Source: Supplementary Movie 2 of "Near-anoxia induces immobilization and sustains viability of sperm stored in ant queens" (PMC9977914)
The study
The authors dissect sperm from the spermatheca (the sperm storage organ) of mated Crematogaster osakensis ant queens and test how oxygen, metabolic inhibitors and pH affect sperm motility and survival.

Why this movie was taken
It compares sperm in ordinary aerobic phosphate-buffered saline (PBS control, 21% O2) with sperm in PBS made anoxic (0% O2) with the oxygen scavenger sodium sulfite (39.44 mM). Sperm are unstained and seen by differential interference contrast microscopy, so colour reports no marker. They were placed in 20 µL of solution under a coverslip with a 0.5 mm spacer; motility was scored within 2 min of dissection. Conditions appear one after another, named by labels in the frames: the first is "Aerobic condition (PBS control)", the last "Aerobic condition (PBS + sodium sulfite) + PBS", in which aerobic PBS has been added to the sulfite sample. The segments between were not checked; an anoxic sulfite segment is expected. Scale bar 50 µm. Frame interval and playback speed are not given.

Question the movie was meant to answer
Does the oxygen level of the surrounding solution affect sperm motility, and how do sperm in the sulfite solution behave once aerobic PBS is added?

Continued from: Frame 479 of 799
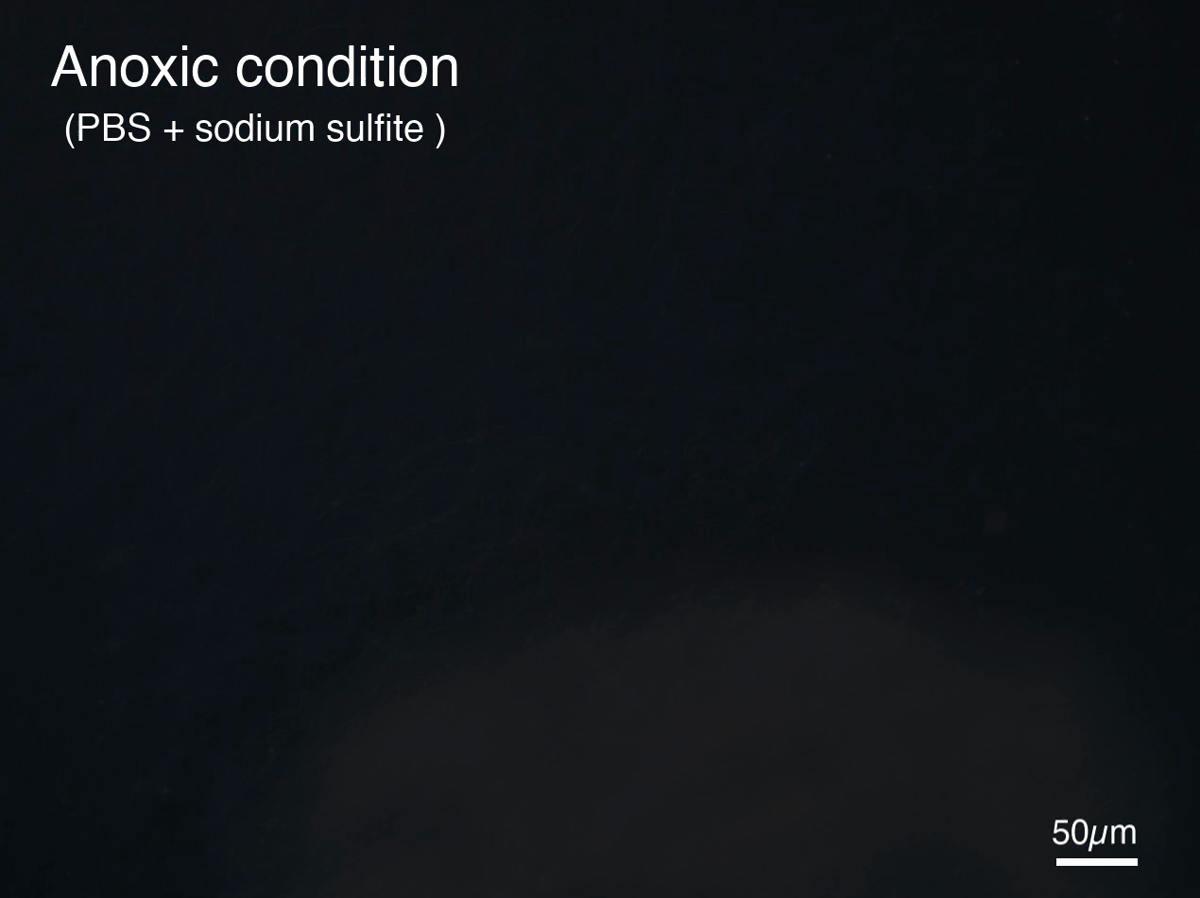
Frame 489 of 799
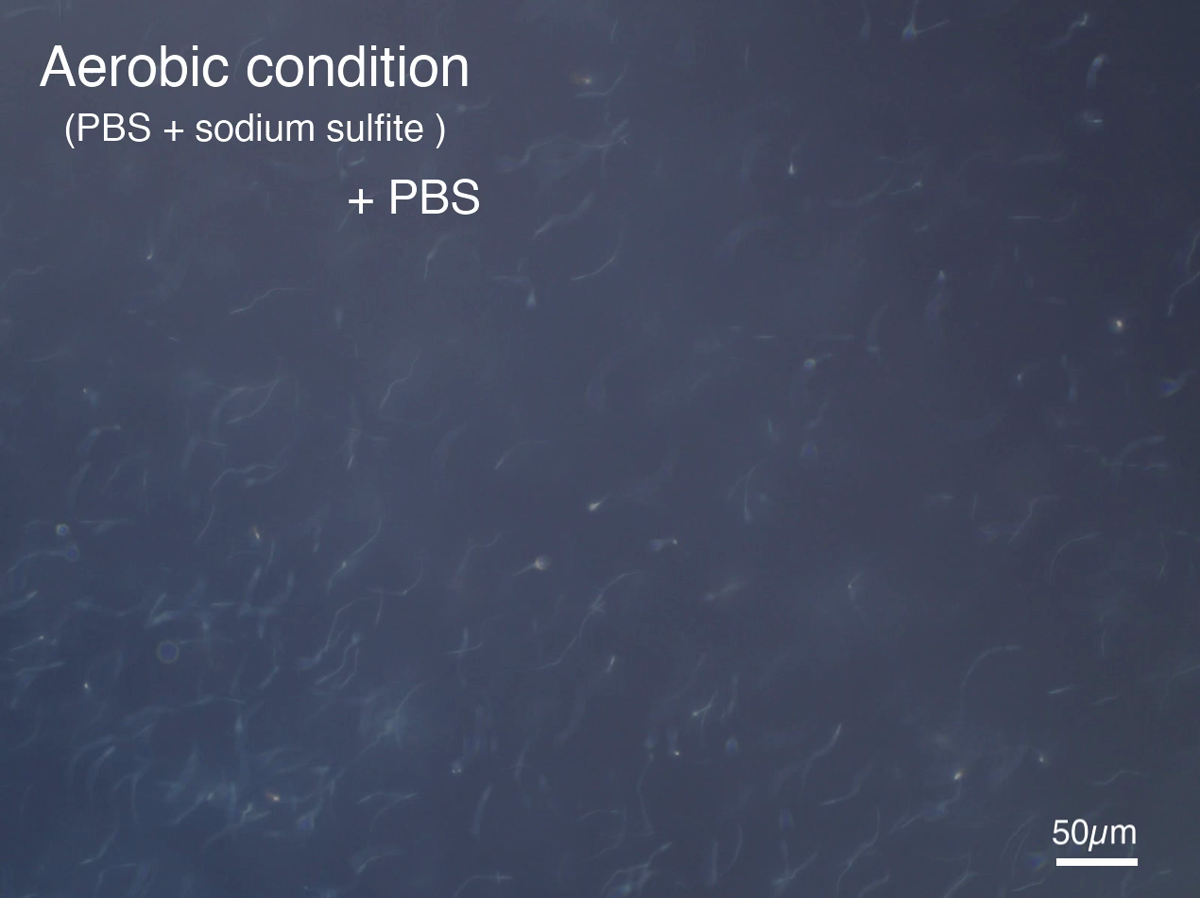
The sperm shown here have had aerobic PBS added to their sulfite solution, as the label states, but it is too early to say that their flagella have restarted. Separate sperm fill the field and the dense mass is absent, so these are not the same neighbours seen in the anoxic segment. The added fluid may have dispersed them, or another region may have been chosen. Recovery can therefore be judged only between groups, not cell by cell.

Many tails are gently curved or sinuous, as they could be if dynein were bending them, but a stopped axoneme can hold such a shape. As the clip brightens, bright points keep their places, so there is little current or net swimming. A few fine tails seem to alter their curve slightly, which is a possible first sign of bending, but the fade-in also reveals more of each tail. If respiration is resuming and restoring ATP, bends should soon travel along these flagella while neighbouring points stay put.

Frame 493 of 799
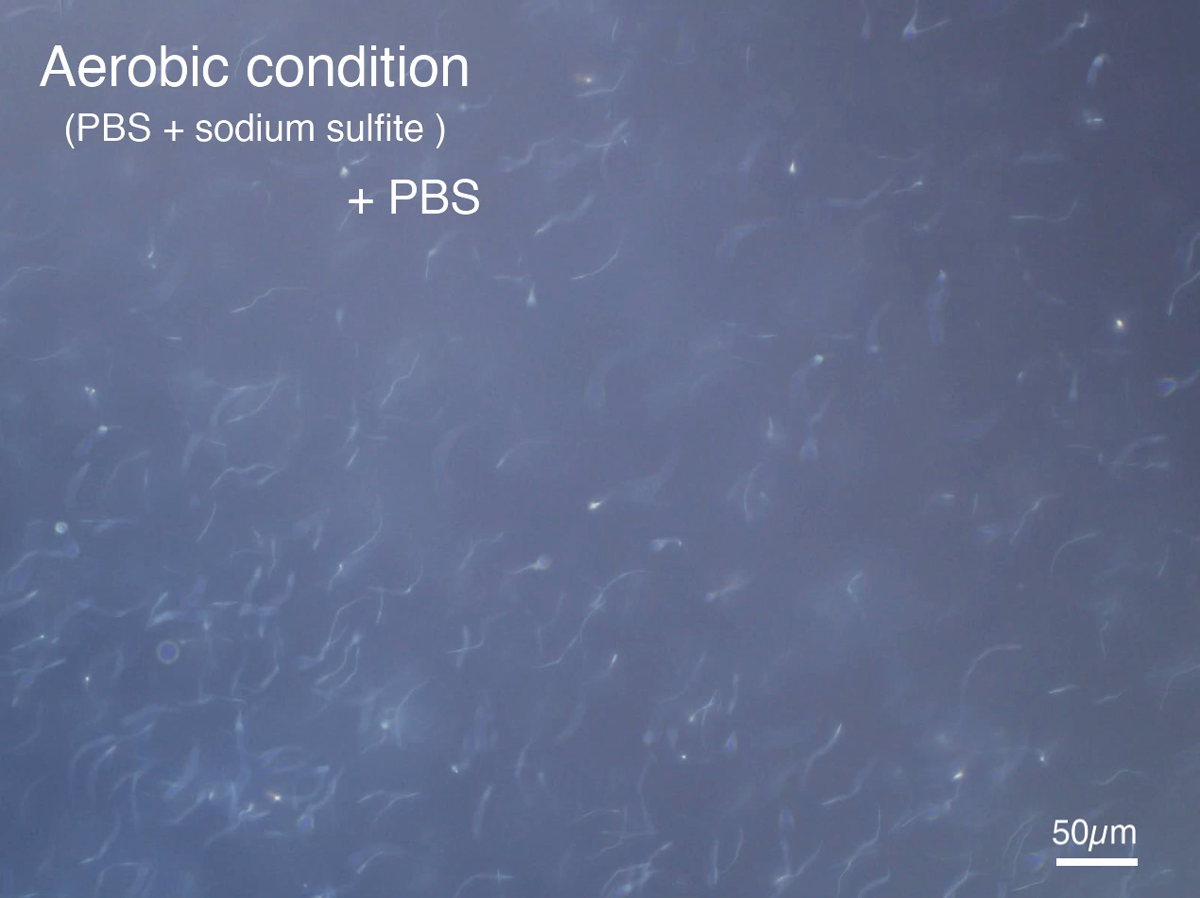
Some of these sperm are now probably moving on their own, the first sign that flagella are active after aerobic PBS was added. One bright end, probably a head or a tail seen end-on, shifts steadily by about 5 µm while points around it stay put, which a shared current would not do. Elsewhere a bright point disappears and another softens into a streak even as the clip brightens, so the fade-in cannot explain these losses. Nearby points stay sharp, which argues against a change of focus. Heads or tails tilting in and out of the focal plane as flagella bend would fit.

In the anoxic sample, points held their places at similarly close sampling. Returning oxygen may be restarting respiration and supplying dynein with ATP, although dilution of sulfite is equally possible. Many tails still hold their curves, no travelling bend can be followed, and local eddies from the added fluid remain an alternative. No cell visibly makes headway.

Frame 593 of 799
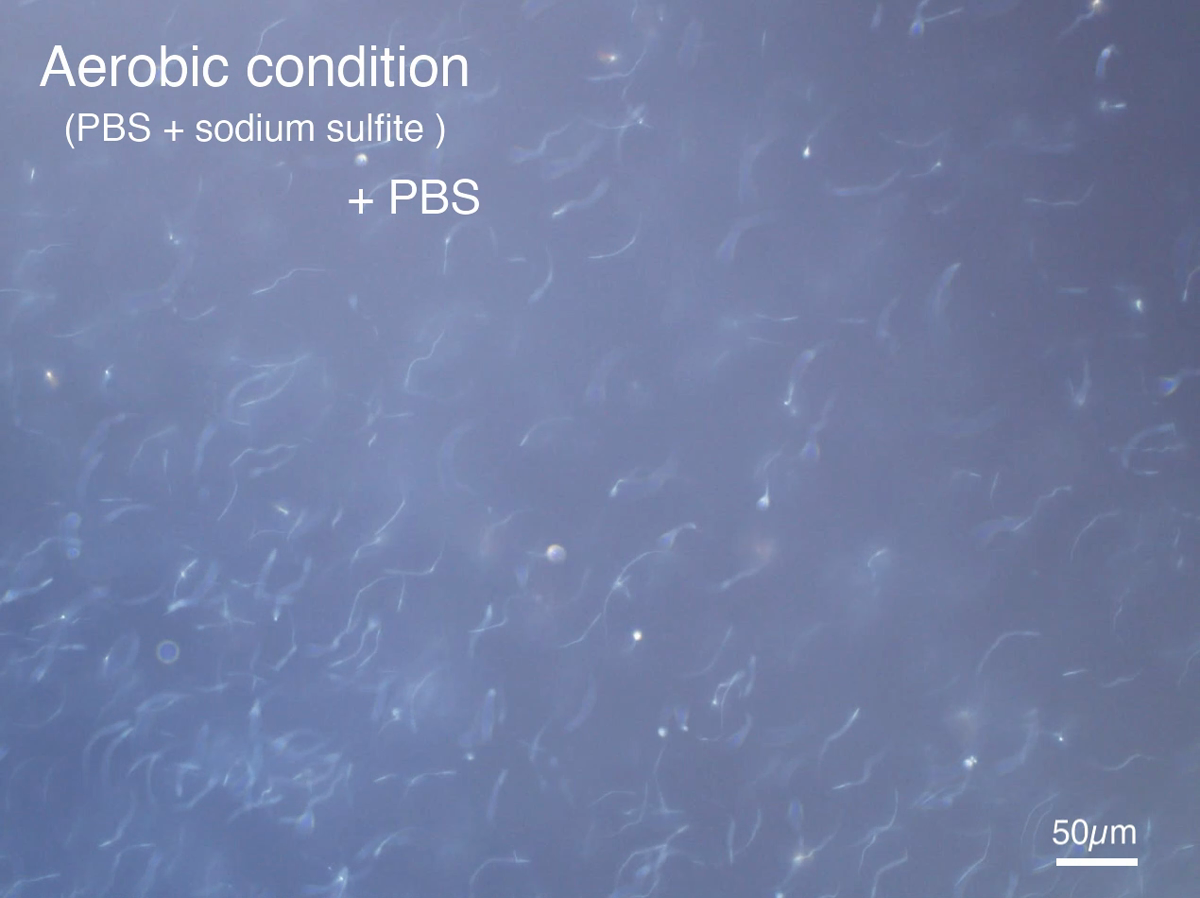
Many sperm are now beating after aerobic PBS was added, which the anoxic sample never did. Bright heads or tail parts sweep back and forth over several micrometres and return again and again, one of them about every 14 frames for the whole interval. That regular return, at different rhythms in neighbouring cells, needs active flagella; drifting, tumbling or glinting particles would not keep time.

The beating does not yet move cells along their own paths. Across the field, tails and points slide together by about 13 µm at a steady pace past a rounded body that stays put, so slow flow carries them. Activity is also uneven: other tails, including a closely spaced pair and a crossed pair, keep their curves as they drift.

The simplest reading is that respiration has resumed and dynein again has ATP, although dilution of sulfite, or a change in pH or osmolality, could also have released the beat. Patchiness may reflect leftover sulfite still consuming oxygen, cells that are injured or stuck, or beats too small to see. Sperm this active are clearly alive.

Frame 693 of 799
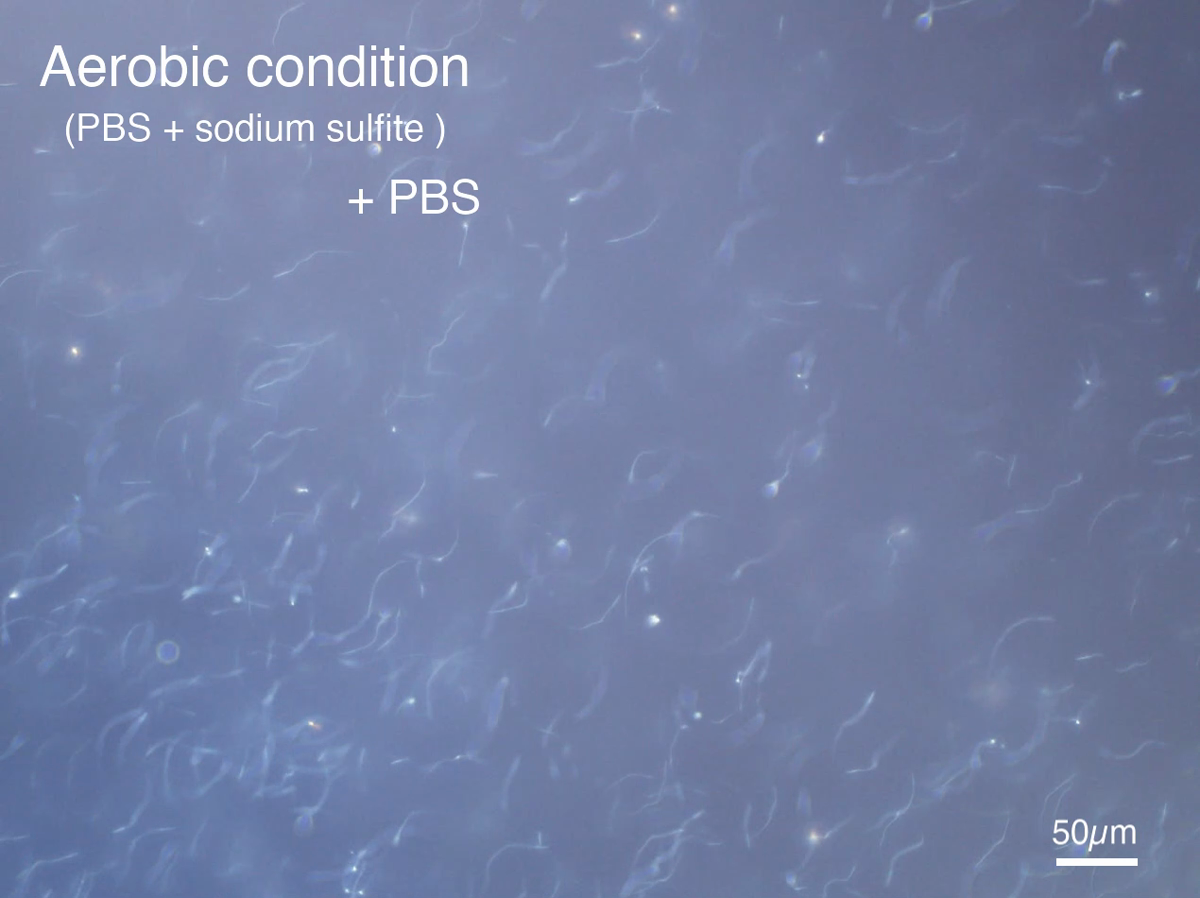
Beating continues across the field after aerobic PBS, so the first strokes were not a brief response to stirring. Bright heads or tail parts keep swinging through several micrometres in regular cycles, and different cells keep different times, mostly between about 15 and 30 frames per cycle. A common current or vibration would have moved neighbours in step, so each flagellum is driving its own movement.

Flow still accounts for travel: free cells go about 13 µm in one direction, some nearly 20 µm and others less than half that, while two rounded bodies stay put, probably stuck to the glass. Cells at different depths are probably carried at different speeds.

Many tails, including a long bent one and a looped pair, keep their overall curves while they drift. Some may be inactive; others may beat with waves too small or too fast to resolve. Such a mixture would follow if residual sulfite leaves oxygen uneven, or if cells differ in reserves or health. Sustained beating suggests that oxygen, or at least the diluted solution, now supports ATP supply.

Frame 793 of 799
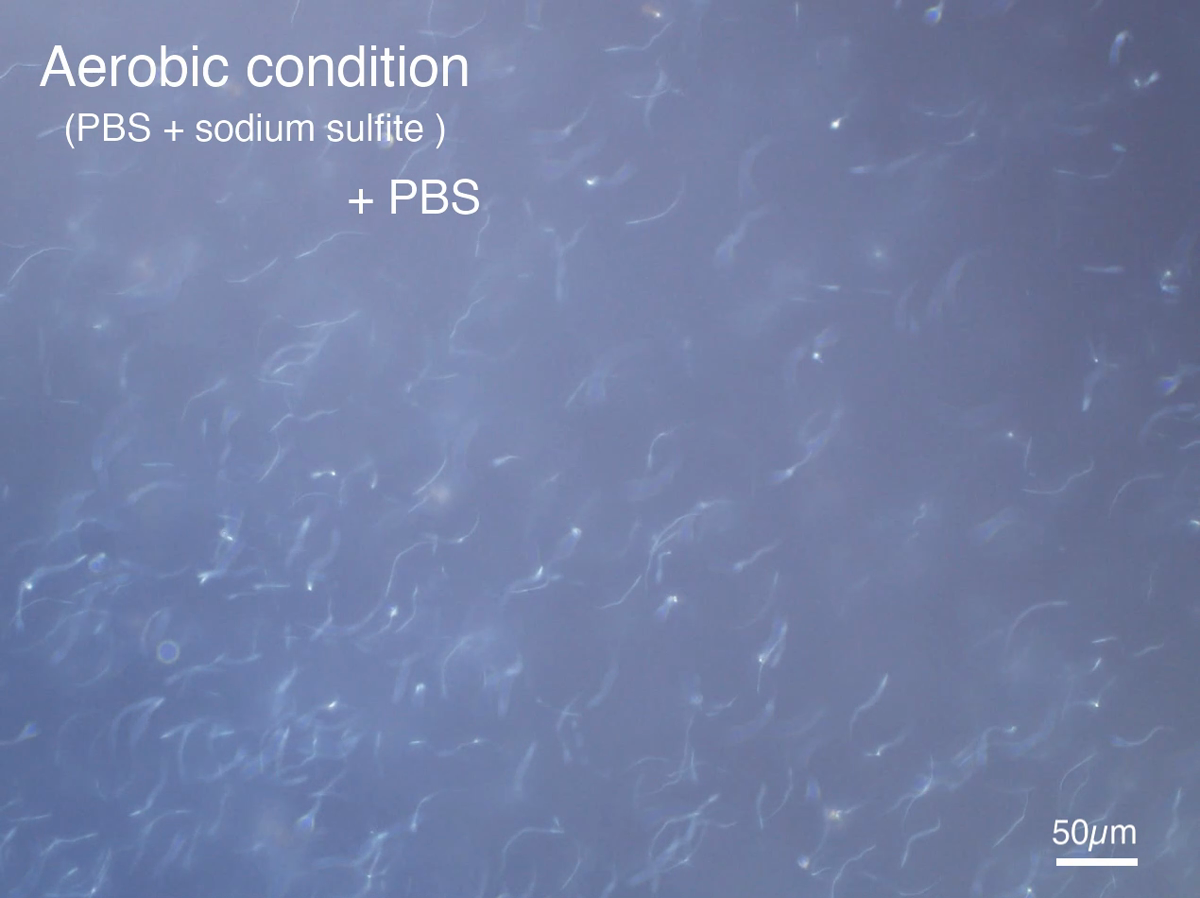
The sperm sustain their beat while a slow current carries them about 14 µm past a rounded body stuck to the glass. Several bright heads or tail parts now show especially clear strokes: each sweeps several micrometres, fades as it leaves focus and returns, in some cells about every 10 to 14 frames. One point regularly becomes two and then one again as a bent flagellum swings through the plane of focus, which random rolling would not repeat.

Even a tail that looks fixed may be active. The long curved tail keeps its overall shape, yet a bright patch creeps about 8 µm along it within some 12 frames, as a small travelling bend would. Other short tails hold their curves and may be idle, stuck or beating below resolution. Some tails look broad or fan-shaped; the blur of a fast beat during exposure could do this, but so could defocus.

Activity has thus lasted through the segment without visible progressive swimming. It fits restored respiration, with dilution of sulfite as the main alternative cause.

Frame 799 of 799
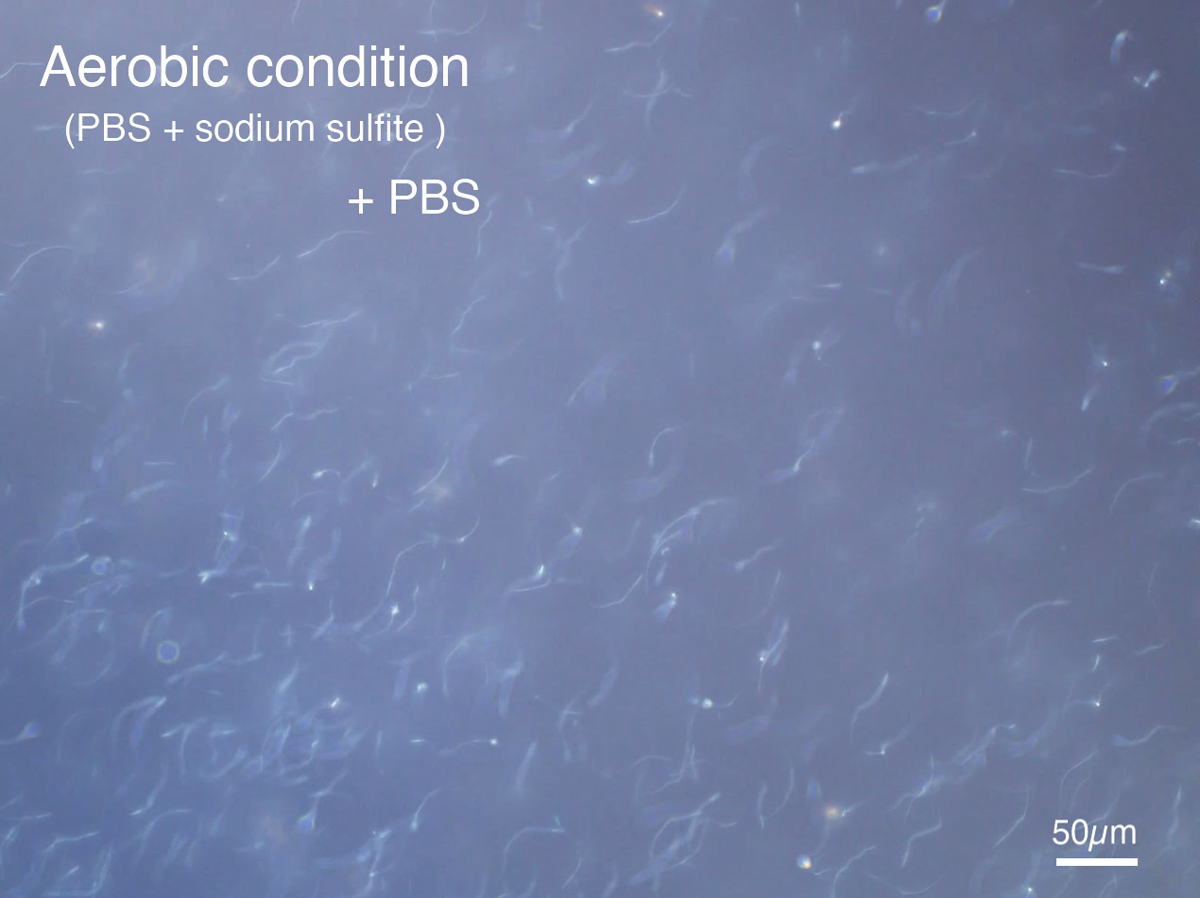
Flagella are still beating as the movie ends. In this short interval the shared current carries tails only about a micrometre, yet two bright points, probably heads or tails seen end-on, shift by about 6 µm while tails beside them hold position. These fit part of the repeated strokes seen in the preceding frames, as do the points that split, brighten or dim. The S-shaped tail, the looped pair and many arcs keep their overall bends, but so few frames cover less than one cycle, so they cannot be called inactive.

The sperm therefore end active but not dispersing. Their beat makes no visible headway, perhaps because the cells are held at one end, or because such waves give little thrust. At the level of the population, the stillness in sulfite has been replaced by widespread though uneven beating in aerated, diluted solution. That argues strongly that the stored sperm are not simply killed by anoxia and sulfite, while leaving oxygen, sulfite removal and pH to be separated by other controls.

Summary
Stored ant sperm use dynein to bend a long flagellum, spending ATP that respiration can supply while oxygen lasts. Times are frame numbers because the interval is unknown. In aerobic PBS (1–239, fading from about 221), sperm beat in place within and beside a cohesive mass. On one free tail, bends travelled about 15 µm along the flagellum and were renewed about every 28 frames, while a dying current carried free cells. A second preparation then appeared (243–479, labelled anoxic from 263). Its tails kept their bends, its fringe did not flicker and no beating was found anywhere; their stopping was not filmed. Lost respiratory ATP probably explains this, though sulfite itself could inhibit. After aerobic PBS was added (about 483–799), separate sperm in a different field beat again, with cycles of roughly 10–30 frames that differed between cells. A slow shared current moved them; other tails kept fixed curves. No progressive swimming was visible at any stage.

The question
The movie answers the question fairly clearly at the level of populations. Sperm beat in aerobic PBS (1–231), were quiescent in anoxic sulfite (263–465) and beat once aerobic PBS was added (497–799). The difference is not due to drift: anoxic frames given the same drift artificially show far less fluctuation. With drift removed, roughly a third to a half of the places containing sperm were active after aerobic PBS, so recovery was widespread but uneven. In the study's companion movie, sperm held in sulfite for 2, 4 and 8 h were likewise still and then active after PBS, which argues against death as the cause of stillness. Limits remain. The fields differ, so no cell is followed from stillness to recovery, and the added PBS also diluted sulfite and may have changed pH and osmolality. The true beat rate is unknown without the frame interval, and fast beats could be missed or sampled as slower ones.

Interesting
First, bright points stud the aerobic mass (1) but are sparse around the anoxic one (359), and in aerobic solutions they flash, split and return in cycles (101–219, 497–799). They are probably heads or tails swung through focus, so their flicker could report activity inside crowded sperm. Confidence is fairly good for the flicker and low for their density, because focus and packing differ. Following one mass through gas-controlled oxygen removal would test this.

Second, anoxic tails stay curved rather than straightening (263–465). Dynein locked in rigor at low ATP could hold them, but natural curvature or sticking to glass could too. Acidity is another route to stillness: in quail storage tubules, low oxygen leads to lactic acid that inactivates flagellar dynein [PMC4664960]. Stillness is sure, its mechanism a guess. ATP and internal pH measurements, and ATP given to demembranated sperm, would help.

Third, after re-aeration some tails keep a large curve while a bright patch creeps along them (775–787), and others look broad or fan-shaped (501–799). Small waves may run on a fixed large bend, giving little thrust. Confidence is low, since defocus can also broaden tails. Short-exposure, high-speed imaging, followed by viability staining, would distinguish these.

